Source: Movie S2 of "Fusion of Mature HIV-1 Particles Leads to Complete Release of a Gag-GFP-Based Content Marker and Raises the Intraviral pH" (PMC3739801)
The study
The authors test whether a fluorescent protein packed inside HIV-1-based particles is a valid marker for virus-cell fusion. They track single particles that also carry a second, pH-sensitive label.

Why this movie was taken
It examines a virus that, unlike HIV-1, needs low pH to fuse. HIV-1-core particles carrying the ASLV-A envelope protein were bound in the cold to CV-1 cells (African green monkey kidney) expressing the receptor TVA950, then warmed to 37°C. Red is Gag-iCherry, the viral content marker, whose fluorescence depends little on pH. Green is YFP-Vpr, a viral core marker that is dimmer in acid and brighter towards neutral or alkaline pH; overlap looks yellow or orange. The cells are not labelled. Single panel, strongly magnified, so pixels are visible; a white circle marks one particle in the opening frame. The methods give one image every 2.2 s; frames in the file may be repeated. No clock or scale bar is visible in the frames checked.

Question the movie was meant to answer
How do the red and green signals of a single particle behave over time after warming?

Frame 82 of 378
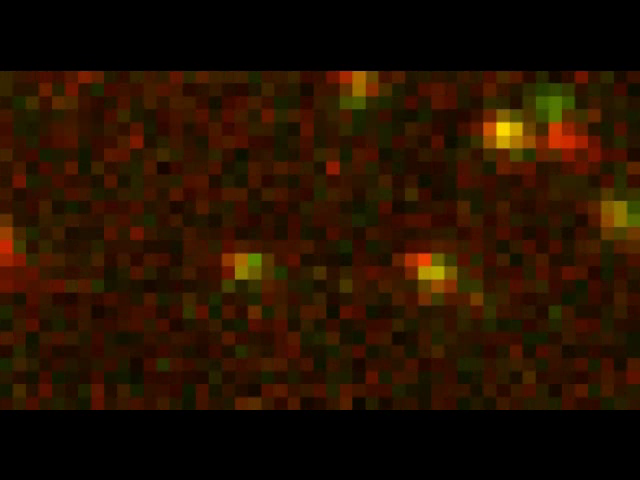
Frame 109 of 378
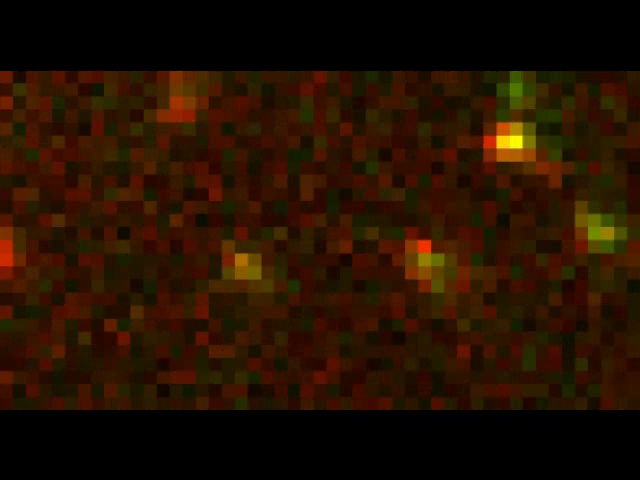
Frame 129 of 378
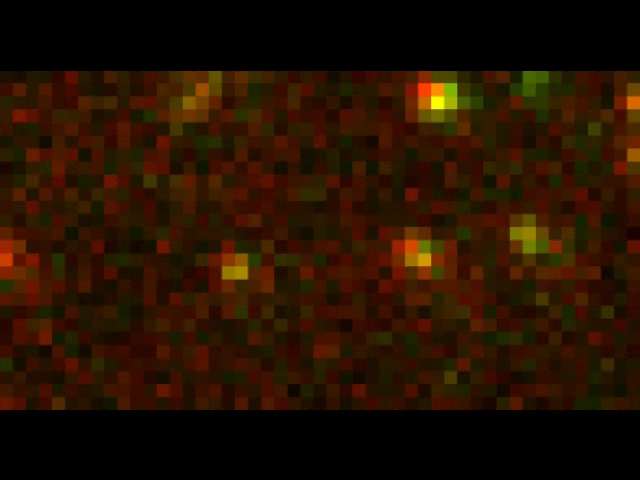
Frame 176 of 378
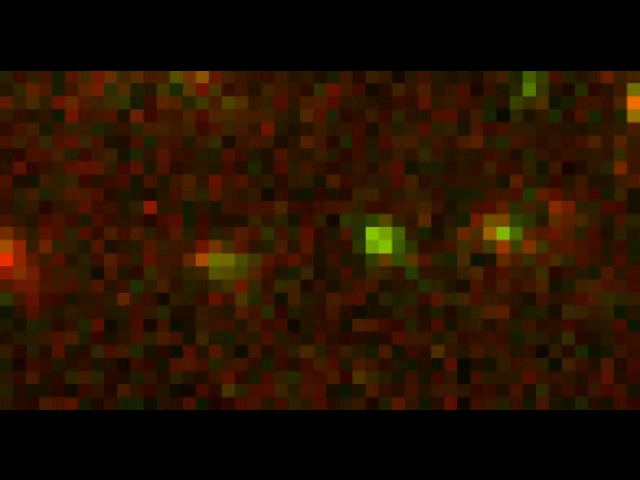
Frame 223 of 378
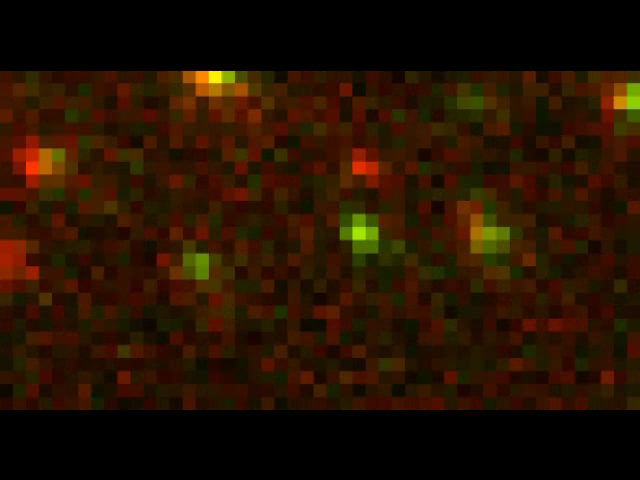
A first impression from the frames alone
An acid-dependent virus releases its content with a YFP jump but no visible acidification step beforehand. Seen: the circled spot carries iCherry and YFP-Vpr through frame 151. By 161 it is compact, YFP-bright and almost free of iCherry; my notes place the switch in one 2.2 s interval at frames 151-154. Known: this envelope needs acid, and YFP-Vpr dims in acid. The expected dimming is not obvious, although the spot looks somewhat more iCherry-weighted in several views from frame 86 to 140. Inference: the virus was already mildly acidified at the start, or it acidified too weakly or too briefly to resolve, or the roughly 1.6-fold jump mainly reflects cytosol being less acidic than the virion interior. The jump alone therefore cannot identify an endosomal site.

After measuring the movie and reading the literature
Acid-dependent virus fuses without visible internal acidification
One virus that needs acid to enter cells showed no detectable drop in its internal pH-sensitive signal before fusing, then brightened about 1.8-fold in one step; this fits a near-neutral interior meeting a slightly less acidic cell interior, an explanation the same laboratory has already published.

This rests on one fusing particle, and its cause is not tested here: there is no pH calibration, acid block or luminal sensor in the movie.

The ASLV-A envelope needs acid, and the YFP inside the particle dims in acid, so one might expect green to sink before the virus opens. In 1 of 1 particles it did not detectably do so. I reduced the movie to 136 distinct images, about 5 s apart rather than 2.2 s. Green starts at 592-631, is 588±6 just before release, and jumps to 1072 in one step as iCherry is lost. The trend before release is -7.7±5.3%; a 15% step lasting about 50 s would have been found nine times in ten, but a 10% step or a gradual fall of up to roughly 18% would not be excluded.

Some measurements lean the other way. All green slopes are slightly negative. In images 28-55 the target's green falls 12±8% while one neighbour's rises 15±7%, though red splits likewise. A wider aperture showed an early green fall, traced to the drawn circle and a passing particle. Fig 5B shows a shared sag of both colours.

The other movies show that the method can see a dip. After ammonium washout green fell from 224 to 20 and recovered to 182 in S5, and from about 190 to 60-70 and back to 172 in S4: 2 of 2 measured. In S1, an HIV-1 envelope particle, green is flat, then doubles: 1 of 1. So the jump alone cannot name an acidic site, as the first reader said.

Of the reader's three options, the third fits best: the interior is slightly more acidic than cytosol. The jump is 1.8-fold as displayed, perhaps 2.2-2.4 after colour mixing. With pKa 7.1 and an assumed cytosol of 7.2-7.6, that implies an interior of about 6.6-7.1; an interior at the 6.3 trigger should give about 4-5.5-fold. A membrane that passes protons slowly would explain this, but virions do acidify in S4, S5 and, by the authors' reading, Fig 4C, so sealing is inference.

None of this is new. The source paper plots the event and calls the interior most likely neutral. The same group gave this explanation for ASLV particles (PMC4625717) and stated that ASLV fusion shows no prior interior quenching (PMC10406333). What remains is a numerical bound for one particle, and two Fig 5A panels that appear exchanged.

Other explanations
1. Interior already mildly acidic from the first image (first reader's option 1). Photometry alone cannot separate this from the leading account, which also has the interior slightly below cytosol. That an endosome caused it is unlikely (about 10%): imaging follows warming from the cold and S1 jumps alike. Needs calibration; not run.
2. Acidification too weak, gradual or brief to see (option 2). About 10%. A step fall of 15% lasting about 50 s is unlikely (90% power); under 10%, a gradual fall up to roughly 18%, or a dip shorter than one 5 s image is not excluded.
3. Fusion at the surface or in a neutral vesicle. Compatible with this movie alone; about 3%, because the paper reports no release or dequenching in ammonium chloride (data not shown). Not testable here.
4. Focus, bleaching or colour leakage hiding a fall. iCherry falls while YFP hardly does; leakage of falling red into green would make YFP look lower, not flatter. Unmixed trial values give 462 to 449 and 411 to 413 from start to release. About 2%.
5. Loss of FRET to iCherry causing the jump. The paper says lysis controls exclude it, data not shown.

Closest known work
Nearest: PMC4625717 (opened, passages read): ASLV particles with YFP-Vpr and Gag-imCherry in CV-1/TVA950, unblocked entry; YFP rise at fusion most likely reflects cytosol slightly above intraviral pH. Same cells, labels and explanation; its figure was not viewed and the passages do not discuss a prior dip.
PMC10406333 (opened, passages read): states that no quenching of an intraviral pH sensor is seen before fusion by IAV HA, VSV G and ASLV Env, unlike Lassa. This is the finding itself as a general statement.
PMC3739801 (source, opened): plots the event in Fig 5B.
PMC3024281 and PMC4065388 (opened, passages read): a sensor on the outer face of ASLV particles does quench in mildly acidic endosomes; different sensor location.
PMC3349758 (opened, passages read): intraviral pH falls after ammonium chloride removal.
Left as new: only the numerical bound for one particle, and the apparent panel exchange in Fig 5A.

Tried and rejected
- Wide-aperture photometry showing a 29% YFP fall: rejected as contaminated by the circle and a passing particle.
- Bright neighbour: tracking failed at images 46-50; right-hand neighbour: the script stopped before output. Only one non-fusing neighbour serves as control.
- First S4 track left the fusing particle; redone backwards from fusion, unreliable through about frame 112.
- Exact colour unmixing was not possible; a range is given.
- Fig 5B was read by eye, not digitised.
- My first hand-in said an interior at pH 6.3 would jump fivefold or more; the correct figure is about 4-5.5x.

